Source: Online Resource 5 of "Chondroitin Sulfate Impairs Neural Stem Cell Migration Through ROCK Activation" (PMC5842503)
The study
The authors culture neural stem cells from the subventricular zone of adult C57BL/6 mice on laminin, or on laminin plus chondroitin sulfate (CS, the sugar side chains of proteoglycans found in glial scars), and examine migration, protrusions, adhesions and the role of RhoA/ROCK signalling.

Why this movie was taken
It belongs to the ROCK-inhibitor test. The file's own caption gives no description; the text cites it for cells on laminin + CS with the ROCK inhibitor Y27632 (10 µM in the methods). Single cells express paxillin-GFP, which marks cell-matrix adhesions (white on black). TIRF microscopy shows only fluorescence close to the coverslip. One panel, no labels or clock. The methods give imaging from about 40 min after plating, one frame every 3 s for 8 min, which fits the 162 frames. No scale bar is visible in the frames shown; pixel size is not given.

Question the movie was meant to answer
With ROCK inhibited on laminin + CS, what do the paxillin adhesions and the cell edge look like, and how do they behave over time?

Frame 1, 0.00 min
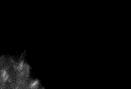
An adult neural stem cell grips laminin through integrins, and paxillin is one of the scaffold proteins that assembles on their cytoplasmic side, linking them to signalling and to actin. Normally Rac-driven actin polymerisation pushes the edge outward over small new adhesions. RhoA, through ROCK, raises myosin II tension, which helps some of these adhesions mature into larger, elongated ones and pulls the edge back. Chondroitin sulfate is thought to limit migration partly through RhoA/ROCK, so with Y27632 present the test is whether the cell on laminin + CS can protrude and keep its adhesions turning over.

The part of the cell in view is already attached: paxillin-GFP is concentrated in three main elongated patches, one well inside the edge and two close to it, above a dimmer haze that is probably unbound paxillin in cytoplasm near the glass. The elongated shape suggests that actin bundles are still organising these sites despite ROCK inhibition, perhaps using residual or ROCK-independent tension. The margin is lobed, and a thin spike extends past one adhesion; it could be a filopodium or a retraction fibre, which a single frame cannot separate. The substrate ahead carries no detectable paxillin, so any signal appearing there later would indicate new protrusion.

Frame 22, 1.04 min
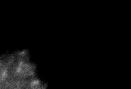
The cell is protruding, and it is building a new adhesion under the advancing membrane. Within about 12 s the notch between the lobed edge and the outer adhesion fills. A thin sheet also widens around the spike, so that by 1.04 min paxillin haze covers substrate that was dark before. Actin polymerisation probably drives this, little opposed by ROCK-dependent contraction, although membrane settling closer to the glass would also add TIRF signal.

Near the spike's tip, paxillin gathers into a distinct patch from about 0.6 min, suggesting that integrins there have engaged laminin and begun recruiting scaffold. The spike therefore probably served as a track for protrusion, which favours a filopodium, though a reused retraction fibre could do the same.

The innermost and outer adhesions stay nearly fixed while the edge moves past, as expected of anchors to the substrate. The adhesion behind the spike instead gains paxillin at its inner end from about 0.6 min, lengthening toward the cell interior while its edge-facing end stays put, perhaps by recruitment along an actin bundle. The outer one becomes broader and less sharply elongated, perhaps remodelling under lower tension, though slightly softer focus could contribute. None has disassembled.

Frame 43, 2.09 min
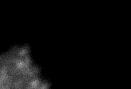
The cell keeps protruding and now remodels its older adhesions as well. The adhesion behind the former spike loses the inner end it had just gained, between about 1.2 and 1.5 min, while paxillin persists at its edge-facing end, leaving a compact patch. Because the centre of signal moves toward the edge, this fits disassembly at the back better than the whole adhesion sliding, which under contractile tension would usually go inward.

The patch at the former spike's tip persists as the sheet widens around it, so this contact has outlasted its first appearance. Beyond the outer adhesion, the advancing margin gathers paxillin into another patch from about 1.6 min, probably a second new adhesion. Between the older adhesions, a spot of haze dims to about 60% of its level near 1.6 min and refills by about 1.85 min, perhaps because the underside of the cell briefly lifts from the glass.

The innermost adhesion fades into the haze while paxillin blurs across the whole cell toward 2.09 min, so lost focus explains this better than disassembly. Turnover with continued protrusion is consistent with weakened ROCK-dependent tension, but this movie alone, without an untreated cell, cannot establish that cause.

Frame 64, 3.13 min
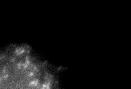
The cell is testing new ground with a thin lamella while consolidating adhesions behind it. From about 2.4 min a faint sheet, probably Rac-driven, spreads beyond the flank between the two outer adhesion groups. By 2.8 min paxillin has gathered at its far corner, and a second small spot follows just ahead by about 3.0 min. From about 2.9 min the side of the sheet below the corner draws in or lifts, leaving these contacts in place on a narrow, dim strip. The sheet as a whole does not fade until a dip in the 3.13-min frame alone, which is too brief to call a retraction. Protrusion here seems fast but thinly secured.

Behind the older margin, a compact adhesion brightens in place until about 3.0 min, while the patch near the former spike's tip becomes elongated. The new adhesion beyond the original outer one nearly doubles in brightness by 3.0 min, and paxillin also builds into a streak along the old edge. Elongation suggests adhesions can still mature with ROCK inhibited, perhaps along actin templates or under residual tension.

Focus sharpens abruptly at about 2.2 min and shows the innermost adhesion still in its original place, so it has persisted as the edge moved on.

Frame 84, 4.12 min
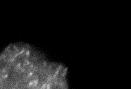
The cell fills in the flank sheet and turns its first contacts there into adhesions. Paxillin haze behind the corner contacts recovers from its dip within one 3-s frame, then climbs well above its earlier level by 3.28 min, so they are again broadly joined to the cell. This suggests that thin membrane was already there and has thickened or settled onto the glass, though rapid actin-driven re-protrusion along the indented side is possible. The contacts stayed put throughout, so they probably served as anchors.

The corner contact brightens into a rod by 3.63 min, then lengthens mainly toward the cell interior, joining a diffuse streak by 4.12 min. The spot ahead also elongates. Inward growth from a nearly fixed outer end fits paxillin recruitment along an actin bundle, perhaps under residual tension, better than whole-adhesion sliding.

In the neighbouring lobe, a broad adhesion resolves into a long, thin streak, while the old-edge streak dims and breaks into spots, probably disassembling. The notch between the lobes fills by 4.12 min, so protrusion and adhesion remodelling continue together.

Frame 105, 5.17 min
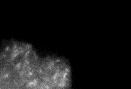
The cell remodels the flank adhesions while the flank lobe advances on two sides. From 4.12 min paxillin builds up toward the inner end of each main adhesion, so that its brightest part lies further in. The outer end keeps its paxillin in the adhesion nearest the margin, and in the other it fades only after about 4.6 min. Recruitment along actin bundles explains this better than sliding of whole adhesions, though some slip under residual myosin tension is possible.

The lobe's front moves out in two steps, between about 4.35 and 4.55 min and again near 5.1 min. Its side margin, which has barely advanced, steps outward within about 9 s between 4.67 and 4.82 min and largely holds. The adhesion near that margin stays in place and brightens until 4.97 min, with a distinct paxillin spot at its outer end by 5.17 min. It probably grips laminin firmly enough to support actin-driven protrusion. A small contact also forms at the lobe's front by 4.82 min and persists as the edge passes it.

The sheet filling the notch withdrew or lifted by about 4.7 min, so that advance was not secured. In the neighbouring lobe, which spreads slightly on its far side, the long streak breaks into diffuse clumps, probably through disassembly.

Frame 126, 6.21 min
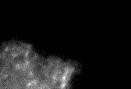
The flank lobe concentrates its adhesion at the outer side, then sends a new sheet past it. The inner of its two main adhesions sharpens until 5.37 min, then loses paxillin and is only a faint patch by 5.86 min. Meanwhile the outer one stays in place and joins the paxillin ahead of and behind it, forming one long streak by 6.21 min. Linking of separate patches fits recruitment along a shared actin bundle, probably under residual or ROCK-independent tension, better than sliding.

The lobe's front corner first draws back or lifts by about 5.5 min, leaving the small front contact at the very edge, where it may have resisted withdrawal. That contact largely disperses by 6.06 min while the streak stays bright, so defocus alone is unlikely. A thin, dim sheet then spreads beyond the corner by 6.21 min without a distinct adhesion yet, while the side margin behind it draws in slightly. In the neighbouring lobe, paxillin clumps disperse but one short adhesion remains.

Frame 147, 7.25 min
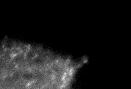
The cell narrows its exploration to a thin projection from the flank corner and forms a new contact at its tip. The dim corner sheet first widens down the side margin at 6.26 min, then largely withdraws or lifts by about 6.5 min, leaving a faint spike. The spike thickens from 6.76 min, and a tapered protrusion reaches its full length within one or two frames near 6.95 min. Such a jump could be actin polymerisation, or an extension already formed above the glass settling onto it. The tip then holds its position, and by 7.25 min paxillin gathers there in a compact spot. This resembles the earlier spike-guided advance.

Just behind, the long adhesion stays anchored and gains paxillin toward the corner by 6.56 min. It then becomes a broader, beaded band by 7.25 min, perhaps through partial disassembly or recruitment along neighbouring actin bundles.

The cell also fills the notch between the lobes, gradually after a brief advance near 6.5 min, and a short paxillin streak is visible there by 7.06 min. This suggests the renewed spread is gaining adhesion. Further back, the compact adhesion behind the old margin disperses between about 6.1 and 6.6 min, while the original outer adhesion stays bright and the innermost one is still visible in place. Turnover is therefore local, with stable, new and dissolving adhesions coexisting under ROCK inhibition.

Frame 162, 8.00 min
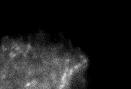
The cell secures its thin projection and widens it into a lamella. The tip contact stays almost fixed while paxillin accumulates behind it, forming a streak by 7.65 min that links with the long flank adhesion by 7.85 min. Recruitment along an actin bundle running back from the anchored tip probably explains this better than sliding. Thin sheets meanwhile fill the substrate on both sides of the projection, so it again seems to guide spreading.

From about 7.65 min the front margin also advances, as a broad, dim sheet with faint spikes and no distinct adhesions yet. The footprint in view grows by about a quarter in these 45 s, the fastest spread so far. Actin-driven protrusion is likely, though membrane settling toward the glass could contribute.

Behind, the beaded band resolves into narrower streaks, suggesting reorganisation rather than wholesale disassembly. The short notch streak disperses, so that contact did not last. The original outer adhesion persists, now far behind the edge, while the innermost one fades until it barely stands out from the surrounding paxillin. With ROCK inhibited on CS, this cell keeps protruding and elongating adhesions, but attributing that to the inhibitor requires the untreated comparison.

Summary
The neural stem cell advances by extending protrusions, probably actin-driven, and assembling paxillin adhesions that can link actin to the laminin-bound integrins; some sheets withdraw or lift, while contacts beneath others hold.

From 0 to 1 min, the membrane spreads around a spike and paxillin collects near its tip. By 2.1 min, an older adhesion has gained and lost its inner end; the innermost one's fading then was defocus. From 2.4 min, the cell opens a flank lobe. Its side draws in at about 3 min, but the sheet refills over persisting contacts, and elongated adhesions form there by 4.1 min. Paxillin then builds toward their inner ends while the lobe's front (from 4.35 min) and side (4.7–4.8 min) step out. Separate patches join into a long streak by 6.2 min.

A thin projection appears abruptly near 6.95 min, gains a tip contact by 7.25 min and widens into a lamella by 8.0 min as the front also spreads. The innermost adhesion has by then nearly faded into the surrounding paxillin, while the original outer adhesion survives far behind the edge, with its brightest part displaced inward.

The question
With ROCK inhibited on laminin + CS, the edge is lobed and exploratory, with broad lamellae, thin spikes and brief local withdrawals, but strong net advance: the footprint in view grows about fourfold, fastest in the last 45 s. Adhesions are mixed: small spots and clumps lasting about one to four minutes, alongside elongated streaks that grow or link over minutes (4.12, 6.21, 8.00 min). Older contacts can persist behind the advancing edge.

The movie answers the descriptive question partly. It shows protrusion and turnover clearly, but only a cropped part of one cell, with variable focus and no scale. Imaging began about 40 min after plating, so the growth may be spreading rather than migration. Two other paxillin movies of the paper, whose conditions are not stated in their files, also show advancing edges with elongated adhesions, so these features alone do not mark an inhibitor effect. Whether Y27632 restores this behaviour requires identified untreated CS and laminin-only cells.

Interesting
1. Spikes precede lamellae at two sites (0–1 and 6.5–8.0 min), each with paxillin gathering at or near the tip. Spikes may select where sheets adhere. In fibroblasts on fibronectin, filopodial shaft adhesions elongate when an advancing lamellipodium overruns them [PMC4167701]. Sequence is fairly certain, causation is not. Image actin with paxillin and inhibit filopodial formation, for example by depleting fascin.

2. Adhesions elongate and link despite ROCK inhibition (3.3–4.1, 5.2–6.2 and 7.25–7.85 min). In U2OS cells, elongated adhesions persisted at 2–5 µM Y-27632 but shrank to puncta at the edge at 10 µM [PMC3726642], the dose in these methods. Incomplete inhibition, residual myosin activity through MLCK or MRCK, a cell-type difference or an actin-bundle template could explain the contrast. Elongation is well seen; the mechanism is a guess. Confirm inhibition by myosin light-chain phosphorylation, add blebbistatin, and use photoactivatable paxillin to separate recruitment from sliding.

3. Flank contacts stay put while the sheet beside them draws in (2.9–3.2 min), and haze around them then rises strongly by 3.28 min. They may anchor recovery. The deepest dip lasts one frame, and membrane lifting and settling could mimic retraction and regrowth, so confidence is low to moderate. Test with a membrane marker in TIRF and widefield, then laser-ablate single contacts.

